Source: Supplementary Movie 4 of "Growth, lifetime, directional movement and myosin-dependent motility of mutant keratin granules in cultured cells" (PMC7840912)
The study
The authors film human MCF-7 breast cancer cells that stably produce a fluorescent keratin 14 mutant (EYFP-K14R125C). Mutations of this residue cause the blistering skin disease epidermolysis bullosa simplex. The mutant keratin forms granules in the cytoplasm, and the authors develop automated image analysis to follow single granules.

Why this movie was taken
It is one of the close-up examples of the tracking method, in an untreated cell. Grey/white signal is EYFP-K14R125C; spots are keratin granules. Circles and lines are software overlays, not fluorescence: green marks a selected set of granules and their tracks, and magenta circles mark granules from other tracks. The green lines are already drawn in full in the first frame. Thin grey lines are not explained. The cell periphery is at left. Single panel, 3 frames per min, 97 frames; printed clock 00:00 to 32:00 min. Scale bar 1 µm.

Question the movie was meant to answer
What happens to the position, brightness and number of the selected granules over the time they can be tracked?

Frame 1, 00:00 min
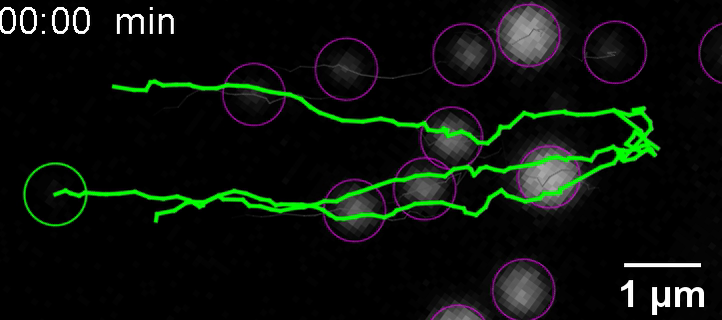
The keratin 14 mutant in this MCF-7 cell collects into separate cytoplasmic granules instead of extending into long filaments. Keratins normally pair as type I–type II heterodimers, which assemble into tetramers and then filaments. Arginine 125 lies in the helix initiation motif at the start of the rod. In other cells R125C breaks keratin filaments up into aggregates [PMC10443796], yet a different change, R125H, still allows filaments to form in vitro [PMC7177522], so how the mutation produces granules is not settled. K14 is type I, so its partner here is probably the cell's own K8. In keratinocytes with R125P, particles form at the periphery, move inward unless actin is disrupted, enlarge, and disappear within minutes [PMC7177522]. The movie asks whether the selected granules follow this course.

At the start, the one selected granule is a barely detectable spot nearest the cell periphery, so it contains little EYFP-K14R125C and may be newly formed. Most granules deeper in the cell are brighter, consistent with growth during inward travel, but a faint one also lies deep, so depth alone does not set keratin content. Three precomputed tracks span up to about 8 µm and converge at their inner ends, which hints at inward transport and perhaps fusion. A single frame cannot show direction, speed or merging.

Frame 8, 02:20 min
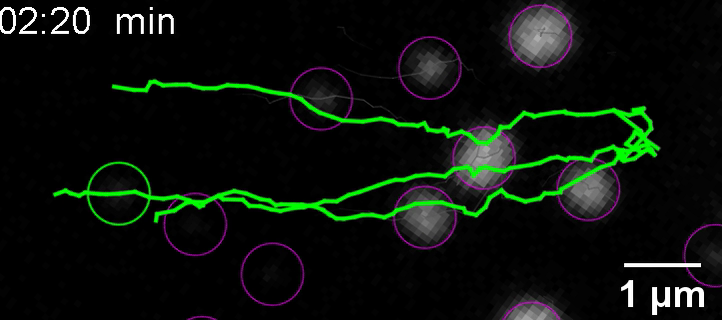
The cell is carrying its keratin granules inward from the periphery, settling the direction left open at the start. The selected granule moves about 0.8 µm in 2 min 20 s (roughly 0.35 µm/min). It is still barely detectable, yet its EYFP-K14R125C signal about doubles on the way with no neighbour in contact, so it is already taking on keratin, probably as soluble subunits. Several mid-zone neighbours advance by a similar 0.9–1.1 µm, while the deepest bright granules move less. This shared inward drift is what coupling to retrograde actin flow would produce, although actin is not imaged.

Granules also appear to fuse. Two mid-zone granules close in, form an elongated body at 02:00 and become one brighter spot by 02:20; a dimmer granule likewise joins a bright, nearly stationary one deeper in. Coalescence can thus enlarge granules in addition to subunit addition, though overlap in depth could mimic it. Meanwhile, very faint granules become detectable toward the periphery, probably new assembly. Elsewhere one granule fades and is lost, through disassembly, fusion or leaving focus.

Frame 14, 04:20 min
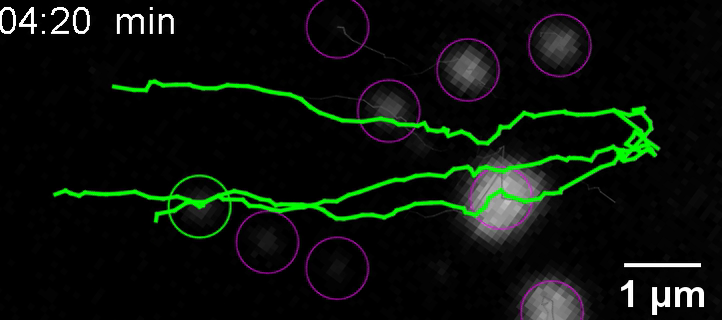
The keratin granules keep flowing inward, and the selected one goes on gaining keratin: it covers about 1.1 µm in 2 min (roughly 0.5 µm/min, faster than before), and its EYFP-K14R125C signal rises by about two-thirds, from barely detectable to faint but clear. It meets no other granule on the way, so it probably grows by adding soluble subunits. Its peripheral neighbours travel 0.8–1.0 µm and two also brighten slightly, whereas most granules deeper in move only about 0.3–0.6 µm, as expected if retrograde actin flow weakens away from the edge.

Deeper in, two bright granules, still separate at 03:40, form an elongated body at 04:00 and a single larger, brighter one by 04:20. This strengthens the case for fusion, which would lower granule number while conserving keratin. A nearby deep granule instead dims steadily almost in place and is gone by 04:20, without joining a neighbour. Gradual disassembly into soluble keratin fits, although drift out of focus remains possible.

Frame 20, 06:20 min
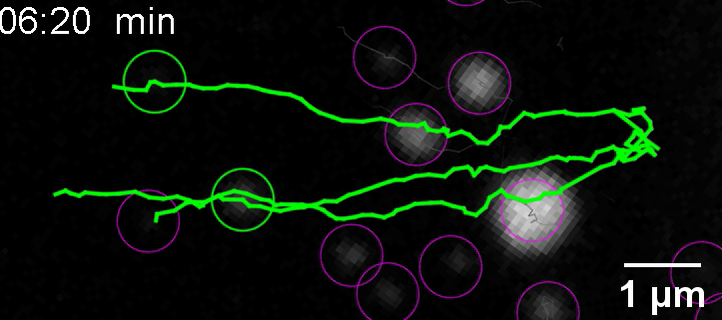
The cell is renewing its keratin granules at the periphery while some deeper ones disappear. A second selected granule enters detection at 05:00 at the outer end of its track, barely above background, and moves about 0.5 µm inward by 06:20. Another faint granule appears near the edge at 06:00, so keratin assembly there is probably continuing, though rising into focus could look similar.

The first selected granule advances about 0.6 µm, more slowly than before and in steps: it nearly stalls until 05:00, then moves in bursts. Its EYFP-K14R125C signal still rises by about 40%, again without contact, so its growth continues while transport falters. Peripheral neighbours travel 0.7–1.1 µm, so local coupling to the inward flow probably varies.

The large granule formed by apparent fusion becomes rounder and remains single, supporting true coalescence, and its total signal grows by about a fifth to a quarter with no further visible merger. One deep granule fades almost in place within about a minute and another dims markedly; both fit disassembly, but the faster loss could equally be defocus.

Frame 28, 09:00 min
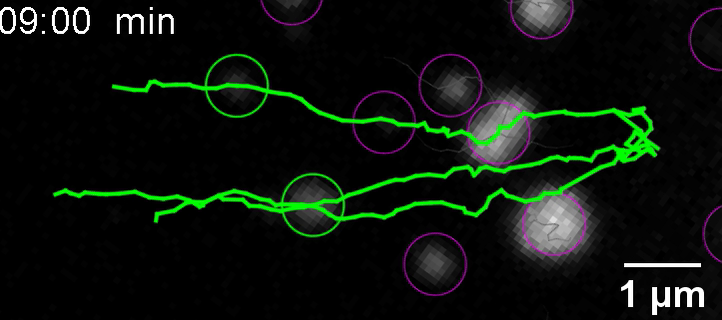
Both selected granules take on keratin while the inward flow carries them. The first covers about 0.9 µm and the second about 1.1 µm in 2 min 40 s (roughly 0.35–0.4 µm/min). The EYFP-K14R125C peak of the first rises by about a third, and that of the second roughly triples. Subunit addition probably contributes. A very faint granule trailing the first loses its circle after 08:20 but stays visible and catches up to about 0.5 µm by 09:00, without having fused yet.

Deeper in, two bright granules about 1 µm apart converge, touch by 08:40 and form one elongated body by 09:00, which the software counts as a single granule. A smaller mid-zone granule also takes in a fainter one: they touch at 08:00–08:20 and are one by 08:40, with a signal close to the sum of the two, as coalescence predicts. The fainter partner had already lost its circle, so tracking would have missed this merger.

The largest granule creeps about 0.3 µm and has begun to lose keratin: after 06:40 its area and total signal decline, by about a quarter at 09:00, while the first selected granule brightens. One faint granule beside the merging pair fades away by 07:40 without reaching a neighbour, which favours disassembly.

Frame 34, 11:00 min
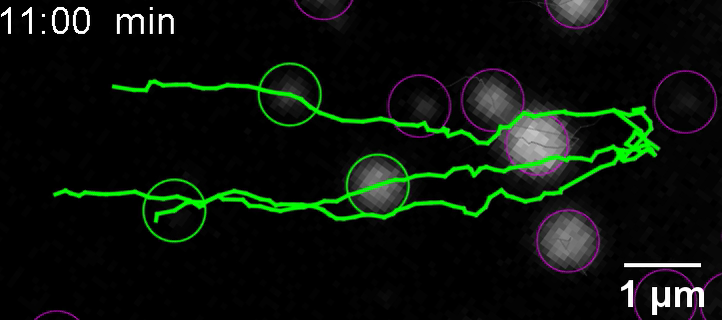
The cell is adding keratin to some granules while others lose it, all within the same inward flow. The first selected granule moves about 0.9 µm in 2 min (roughly 0.45 µm/min) and its EYFP-K14R125C signal rises by about two-thirds. The very faint granule just behind it is last resolved at 09:20 and probably merges with it, but carried only about a third of that gain or less, so subunit addition probably contributes most. The second covers about 0.7 µm and, though still faint, gains about a third. A third selected granule is picked up at 10:20, barely above background, and moves about 0.3 µm inward by 11:00, probably another recent assembly.

Deeper in, the elongated body rounds up by 09:40 and stays single, completing the apparent fusion.

The largest granule, itself an apparent fusion product, goes on shrinking and dimming and loses over half of its remaining signal. A smaller neighbour fades out between 09:20 and 10:20 without reaching another granule. Nearby granules stay bright or brighten, so bleaching or a general focus shift is unlikely; disassembly fits, though individual drift in depth remains possible. A very faint granule also becomes detectable deep in the cell, so appearance is not strictly peripheral, unless it rose into focus.

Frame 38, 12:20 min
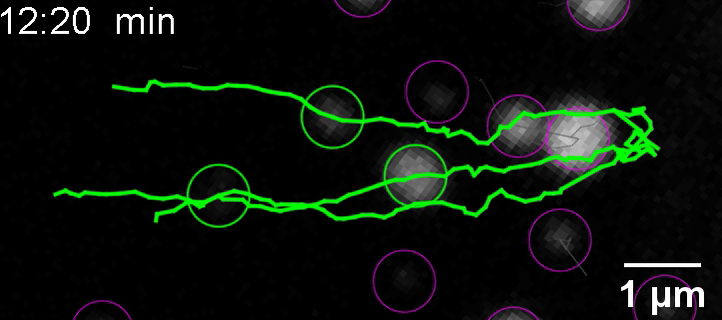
The cell dismantles one granule while a neighbour at similar depth holds its keratin. A large deep granule, the one already shrinking, loses nearly all of its remaining EYFP-K14R125C signal, gradually at first and faster after 11:20, while shifting only about 0.1 µm. About 1.3 µm away, the brightest granule advances about 0.5 µm without dimming, which argues against bleaching or a general focus shift. Probably the large granule is releasing soluble keratin that others can reuse, although the exchange itself is not visible.

The three selected granules keep flowing inward by about 0.5–0.6 µm each (roughly 0.4–0.45 µm/min). The first remains clearly bright, the second gains slightly, and the third also gains slightly but stays barely detectable. Granules travelling at much the same speed thus differ widely in keratin content, so content is not simply set by transport.

The granule trailing the brightest one holds its signal; the pair stays about 0.8 µm apart, so no fusion is shown. A very faint granule becomes detectable in the mid-zone by 11:40, while the faint deepest one drops out of tracking by 12:20.

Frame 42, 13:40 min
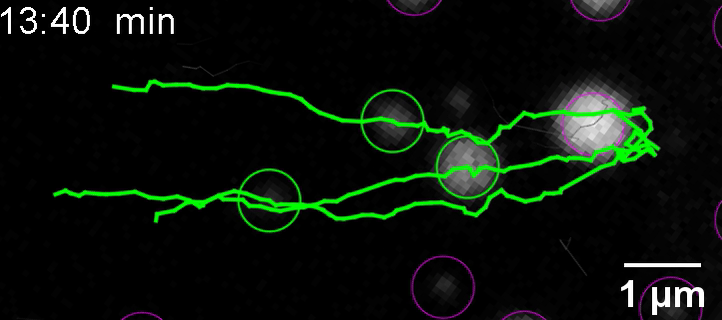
The cell fuses the brightest deep granule with the smaller one trailing it. The pair, 0.8 µm apart and separate at 12:20, forms one elongated body by 12:40, then rounds up by 13:20–13:40 into a single granule with stronger EYFP-K14R125C signal than the larger partner had. Rounding within about a minute suggests loosely bound, rearrangeable keratin rather than stacked filaments, and makes overlap in depth less likely. Here keratin is pooled while granule number falls by one.

The nearby shrinking granule goes the other way: its remnant is barely traceable at 12:40 and gone by 13:00, without joining the fused pair, consistent with completed disassembly, though its last position is uncertain.

The three selected granules ride the inward flow 0.7–0.8 µm in 80 s (roughly 0.5–0.6 µm/min, slightly faster than before) and all gain keratin without visible contact: the first by about 15%, the second by about a quarter, and the still faint third by half or more. A faint mid-zone granule loses its circle after 13:00 yet remains visible, so that is a detection loss, not disassembly.

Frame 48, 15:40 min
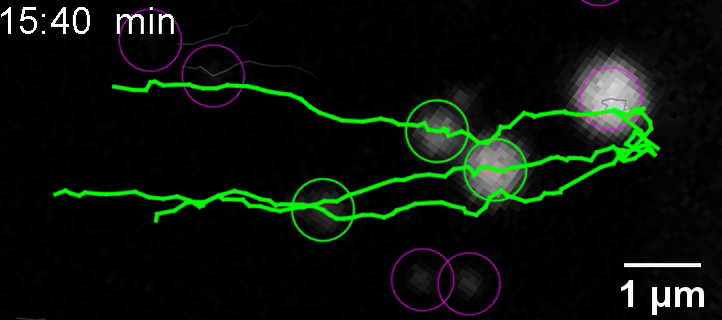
The inward flow slows along all three selected granules, while the cell keeps seeding faint new ones toward the periphery. In 2 min the first and deepest moves only about 0.35 µm, the second about 0.6 µm and the third about 0.7 µm (roughly 0.2–0.35 µm/min). A slowdown in all three suggests that their common carrier, probably actin flow, weakened for a while, most strongly deeper in. Despite this, all three gain EYFP-K14R125C without visible fusion, the second most clearly, by almost half; the third also brightens, though it is still faint. Keratin gain therefore does not require fast transport.

The fused deep granule remains single and bright but shifts about 0.4 µm mostly sideways, so it has largely left directed inward transport.

Very faint granules become detectable near the edge at 14:20 and 15:40, consistent with continuing assembly or rising into focus. A mid-zone granule, picked up by 15:00, closes on a faint one ahead from about 0.8 to 0.6 µm, without touching. The faint granule beside the second selected one barely moves, so their gap narrows to about 0.55 µm, but they have not fused.

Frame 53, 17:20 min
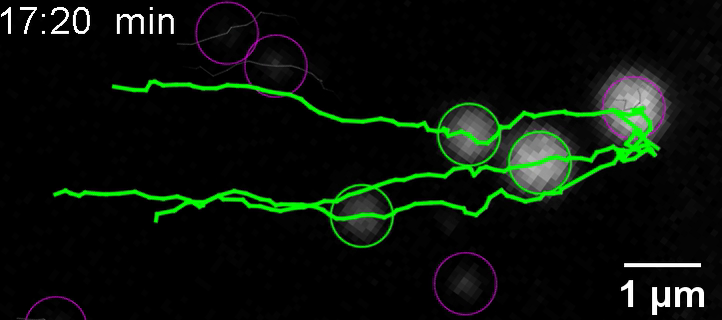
The three selected granules gain keratin while still moving slowly inward. They cover about 0.6, 0.4 and 0.5 µm in 100 s (roughly 0.25–0.35 µm/min); the second nearly stalls between 16:00 and 16:40, then resumes. The third now takes on clear EYFP-K14R125C signal and the second also brightens. The faint granule 0.55 µm from the second is gone by 16:00, just as the second's total signal steps up, so absorption fits at least as well as disassembly; the second keeps gaining afterwards, probably by subunit addition. Two faint granules nearer the edge travel 0.8–1.0 µm, supporting faster flow peripherally.

The two converging mid-zone granules do not fuse: the leading one dims by 16:00 and is nearly gone by 16:20, while its follower, hardly brighter, continues inward. Disassembly fits, though defocus is possible.

The fused deep granule resumes moving inward, by about 0.3 µm, so its earlier sideways shift was not a lasting exit from transport. It is also starting to lose keratin: its area shrinks and its total signal falls by about a fifth to a quarter, while the selected granules nearby brighten. Another faint granule becomes detectable peripherally at 16:20.

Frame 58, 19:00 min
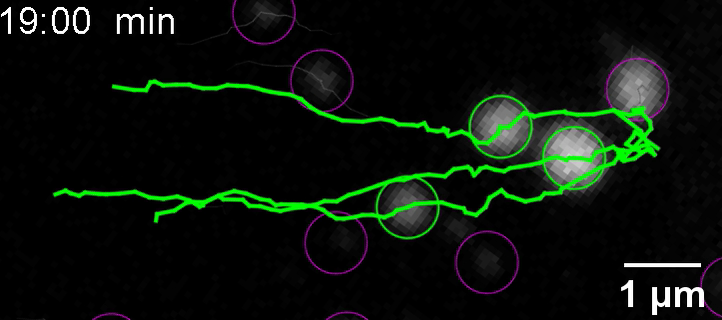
The fused deep granule goes on losing keratin while the selected granules keep collecting it. Its EYFP-K14R125C signal falls by about 40% in 100 s, faster than before, and its bright area shrinks as it shifts about 0.25 µm mostly sideways. The first selected granule, just over 1 µm away, brightens over the same time, so bleaching or a general focus shift is unlikely. Disassembly fits, as for the earlier fusion product, but drift in depth remains possible. A faint patch appears beside it by 18:40; whether this is shed keratin or another granule is unclear.

All three selected granules flow inward without visible contact, by about 0.45, 0.45 and 0.6 µm in 100 s (roughly 0.25–0.35 µm/min), the most peripheral moving furthest. The second brightens by about a quarter and the third by 40–50%, again consistent with subunit addition. The third closes on a faint, slower granule ahead from about 1.1 to 0.7 µm, but they remain separate.

Another very faint granule is detected behind the third at 18:20, and a peripheral one gains keratin while travelling about 0.65 µm.

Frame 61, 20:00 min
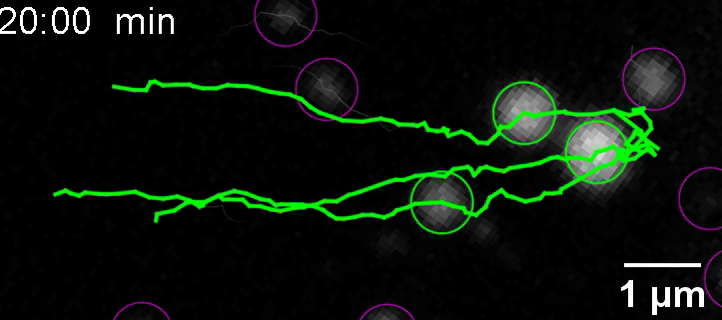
The cell keeps draining keratin from the fused deep granule while the selected granules hold theirs. The fused granule's EYFP-K14R125C signal falls steadily over the minute as it drifts about 0.25 µm. The first and second selected granules nearby stay bright, which strengthens the case for disassembly over bleaching or a general focus shift. The released keratin may return to the soluble pool, but no selected granule clearly gains any in this minute.

The inward flow carries the selected granules about 0.3, 0.35 and 0.45 µm. The first two stay about 1.1 µm apart, so nearness alone does not bring fusion. The third barely gains on the faint granule ahead, which now keeps pace about 0.65 µm away; contact is not imminent.

Another faint granule ahead of the third dims and drops out of tracking by 20:00, probably disassembling. The one behind the third loses and regains its circle but stays visible while advancing about 0.6 µm, so that is unstable detection. A barely detectable spot is also picked up deeper in.

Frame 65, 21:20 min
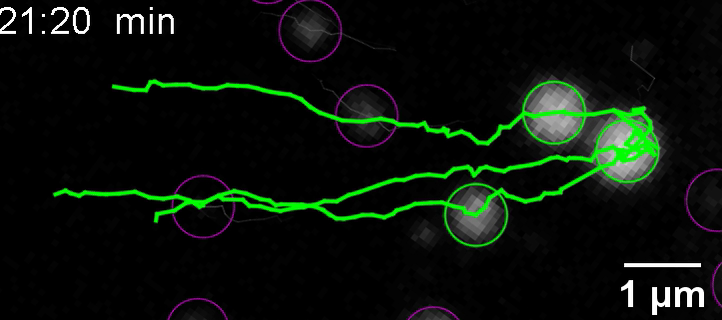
The cell has now dismantled most of the fused deep granule. Its EYFP-K14R125C signal falls in every frame from 20:00, the software loses it by 21:20, and only a faint remnant is left, about 0.4 µm from its starting position and away from the first selected granule. It joins no neighbour, and the first and second selected granules stay bright, so disassembly into soluble keratin fits best; drift in depth is not excluded. A second apparent fusion product thus ends this way, so pooling keratin does not stabilise a granule for long.

The inward flow carries the three selected granules about 0.4, 0.4 and 0.45 µm in 80 s (roughly 0.3–0.35 µm/min). The first reaches the zone where the tracks converge, but the second stays about 1.1 µm behind. The third gains about a third more keratin signal without touching another granule, so subunit addition probably resumes after the previous minute's pause; the faint granule ahead of it pulls away, then fades almost completely by 21:20.

A barely detectable granule appears peripherally at 21:20, probably newly assembled.

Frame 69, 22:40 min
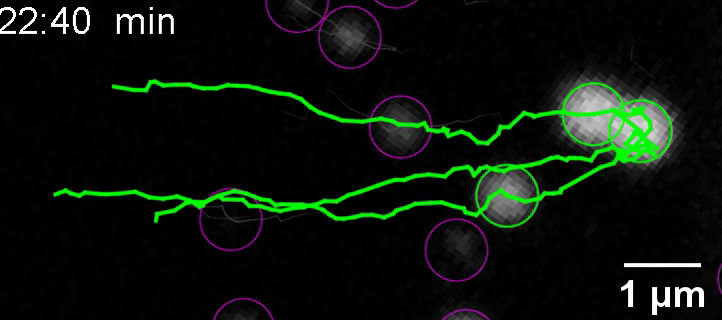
The first and second selected granules now come into contact, probably the start of fusion. They stay about 1.0–1.1 µm apart until 22:20, then close to roughly 0.65 µm in the next 20 s, and EYFP-K14R125C signal fills the gap. The second moves inward while the first moves back toward it, each by about 0.2 µm. Inward flow alone would not produce this sudden mutual approach; local forces or surface cohesion after contact might. Two bodies are still distinguishable, so mixing is not shown and overlap in depth remains possible.

The third continues inward by about 0.45 µm in 80 s (roughly 0.35 µm/min) without contact and gains modestly, by about 15%. The second had also brightened by about a sixth before contact, so keratin addition went on up to the meeting. The inward flow persists, and neighbours closer to the periphery travel 0.4–0.5 µm.

The remnant of the dismantled deep granule fades out while the selected ones stay bright, consistent with completed disassembly. The faint granule behind the third regains its circle at 22:20, but was visible throughout, so it is not new.

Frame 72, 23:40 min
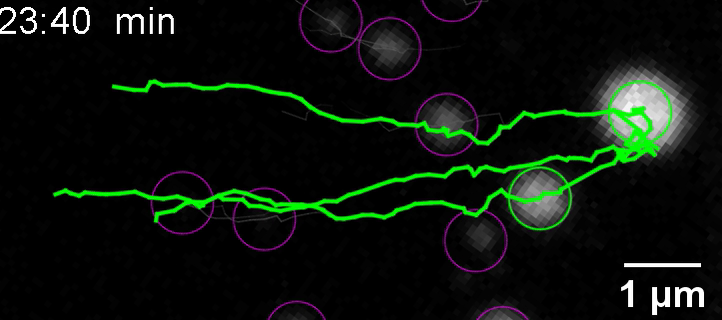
The first and second selected granules fuse, so pooling of their keratin, rather than disassembly, takes the selected number from three to two. They form one elongated body, tracked as a single granule by 23:00, which becomes compact by 23:20 and nearly round by 23:40. Its EYFP-K14R125C signal peaks higher than in either partner, while the total stays close to the sum of the two. Together, the rounding within about 40 s and the conserved total make true coalescence more likely than overlap in depth, and suggest cohesive, rearrangeable keratin. Pooling explains the brightening without any sudden subunit addition.

The inward flow carries the third selected granule about 0.4 µm in 1 min, at most slightly faster than before, with a slight further keratin gain. It is still about 1.7 µm from the fused granule. Neighbours nearer the edge travel about 0.4–0.6 µm, so transport continues across this region.

Another barely detectable granule is picked up peripherally at 23:40, probably newly assembled, though it may have risen into focus.

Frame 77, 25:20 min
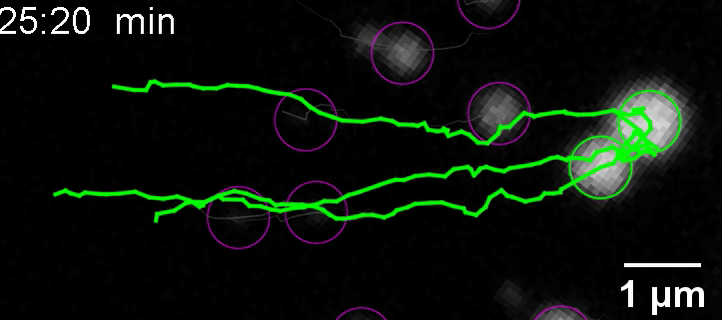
The fused selected granule already begins to lose keratin, and the third is then suddenly drawn against it, probably setting up another fusion. By 25:00 the fused granule has shrunk and lost about a fifth of its EYFP-K14R125C signal, while the third and other neighbours brighten, so bleaching is unlikely; disassembly fits, though drift in depth is possible. The inward flow carries the third only about 0.3 µm in 80 s (roughly 0.2 µm/min), then it jumps about 0.6 µm in the final 20 s. The gap shrinks from roughly 1.4 to 0.9 µm and signal bridges it. The fused granule moves mostly sideways, so this approach is less mutual than the previous one. Local pulling or cohesion may act at short range, but both bodies remain distinct.

The third gains about 15–20% before contact, probably by subunit addition; its further brightening at contact may be overlapping signal. A faint granule about 1 µm behind it, still clear at 25:00, is gone by 25:20. Such abrupt loss fits defocus or unresolved rapid fusion better than gradual disassembly.

Neighbours toward the periphery flow inward about 0.7 µm in 100 s. Two others close from about 0.8 to 0.5 µm; the follower loses its circle but remains visible. A barely detectable granule appears at 25:00.

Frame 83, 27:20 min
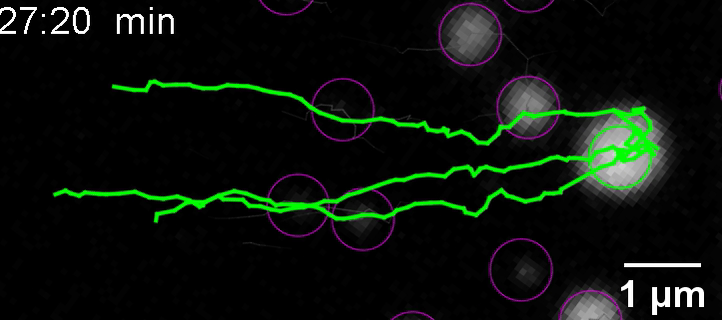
The third selected granule fuses with the earlier fusion product, so coalescence has now pooled the keratin of all three into one granule, which at once starts to lose some of it. The two bodies close from about 0.9 to 0.45 µm by 26:00, both moving toward each other, and are tracked as one by 26:20. The body stays elongated through 26:40 and rounds up by 27:20. This takes about a minute, somewhat longer than the previous fusion, perhaps because more keratin must rearrange. Its total EYFP-K14R125C signal matches the sum of the partners until about 26:20, as coalescence predicts, then falls by about a fifth by 27:20 while the body becomes compact. Neighbours brighten meanwhile, so early disassembly is more likely than bleaching, though drift in depth could contribute.

The closing pair nearer the periphery also appears to fuse: the follower is no longer separate at 25:40, leaving a single, rounded granule that travels inward about 0.9 µm in 2 min.

Meanwhile, inward flow carries fainter peripheral granules 0.5–0.8 µm, and one gains slight signal without contact. A faint granule deeper in repeatedly loses its circle but remains visible, so that is unstable detection.

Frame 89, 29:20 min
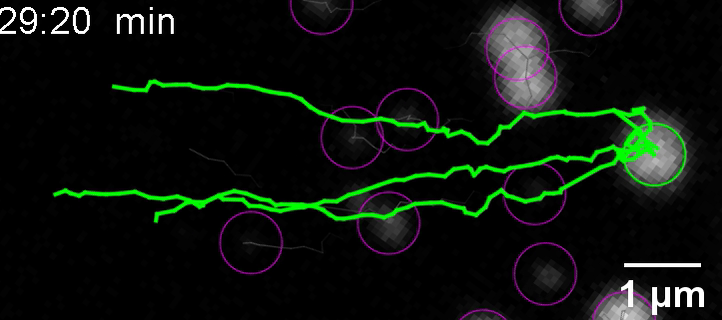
The final selected granule, holding the keratin pooled from all three, loses it faster. Its EYFP-K14R125C peak stays high at first, but its total signal and area keep falling, and by 29:20 about half of the signal present at 27:20 is gone. It barely moves until 28:20, then shifts about 0.4 µm inward. Granules nearby hold or gain signal, so bleaching or a general focus shift is unlikely. Disassembly into soluble keratin fits, as for the earlier fusion products; individual drift in depth remains possible.

Two bright neighbours toward the periphery behave oppositely. They close slowly from about 1.2 to 0.9 µm by 29:00, then both jump together to about 0.4 µm in 20 s, forming one elongated body. This repeats the short-range mutual approach seen before fusion, but full mixing is not yet visible.

A faint mid-zone granule brightens while advancing about 0.35 µm; the one behind it loses its circle after 28:00 but persists as a fainter body that closes to about 0.45 µm by 29:20, so fusion there may be starting but is not complete. Barely detectable granules are picked up at 28:20 and 29:00, one of them deep.

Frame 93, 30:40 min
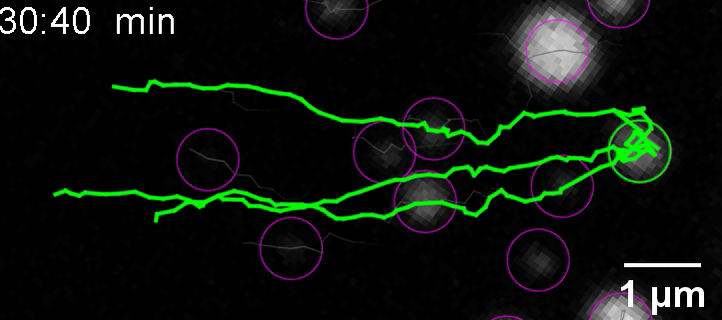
The cell keeps draining keratin from the final selected granule, while the two bright neighbours complete their fusion. The selected granule's EYFP-K14R125C signal falls in every frame and its visible area shrinks; compaction would concentrate the signal, so that alternative is now unlikely. It joins no neighbour and drifts about 0.2 µm back toward the periphery, so its earlier inward step was not sustained transport. Other granules brighten meanwhile, so disassembly into soluble keratin fits best, though individual drift in depth is not excluded.

The neighbouring pair is tracked as one granule by 29:40 and becomes compact and nearly round by 30:20–30:40, with a stronger peak than before. This again fits coalescence of cohesive, rearrangeable keratin. A smaller fusion finishes in the mid-zone: the brightening granule and the fainter body behind it form one elongated shape at 29:40 and a single compact, brighter granule by 30:00.

Inward flow persists, carrying mid-zone granules about 0.4–0.55 µm in 80 s (roughly 0.3–0.4 µm/min). A faint deeper one brightens slightly. A barely visible granule, picked up peripherally at 30:20, is probably newly assembled.

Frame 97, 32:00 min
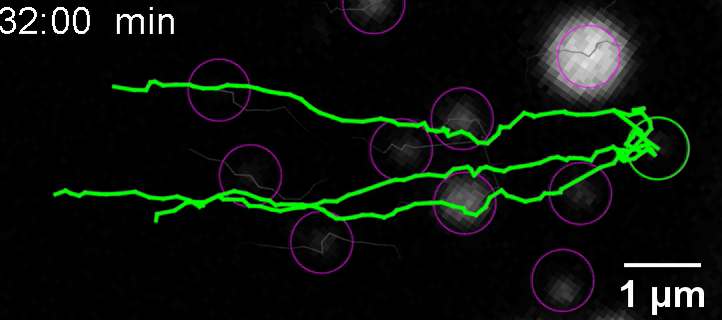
The cell has nearly finished dismantling the final selected granule. Its EYFP-K14R125C signal falls in every frame, leaving only a trace by 32:00 without joining a neighbour. The residual signal drifts slightly toward the periphery until 31:40. The circle's final 0.4 µm inward jump comes at near-background signal, so it is not reliable evidence of transport. The large fused granule about 1.5 µm away stays bright and moves about 0.4 µm inward, again favouring disassembly into soluble keratin, though individual drift in depth remains possible.

Inward flow carries most other granules 0.2–0.6 µm in 80 s. Two mid-zone ones brighten without visible contact, and another barely detectable granule is picked up peripherally at 32:00. Whether they reuse released keratin cannot be seen.

Overall, the selected granules travel inward and gain keratin, fall from three to one by coalescence, and then the pooled granule wanders and fades. This supports the expected assembly–transport–disassembly cycle.

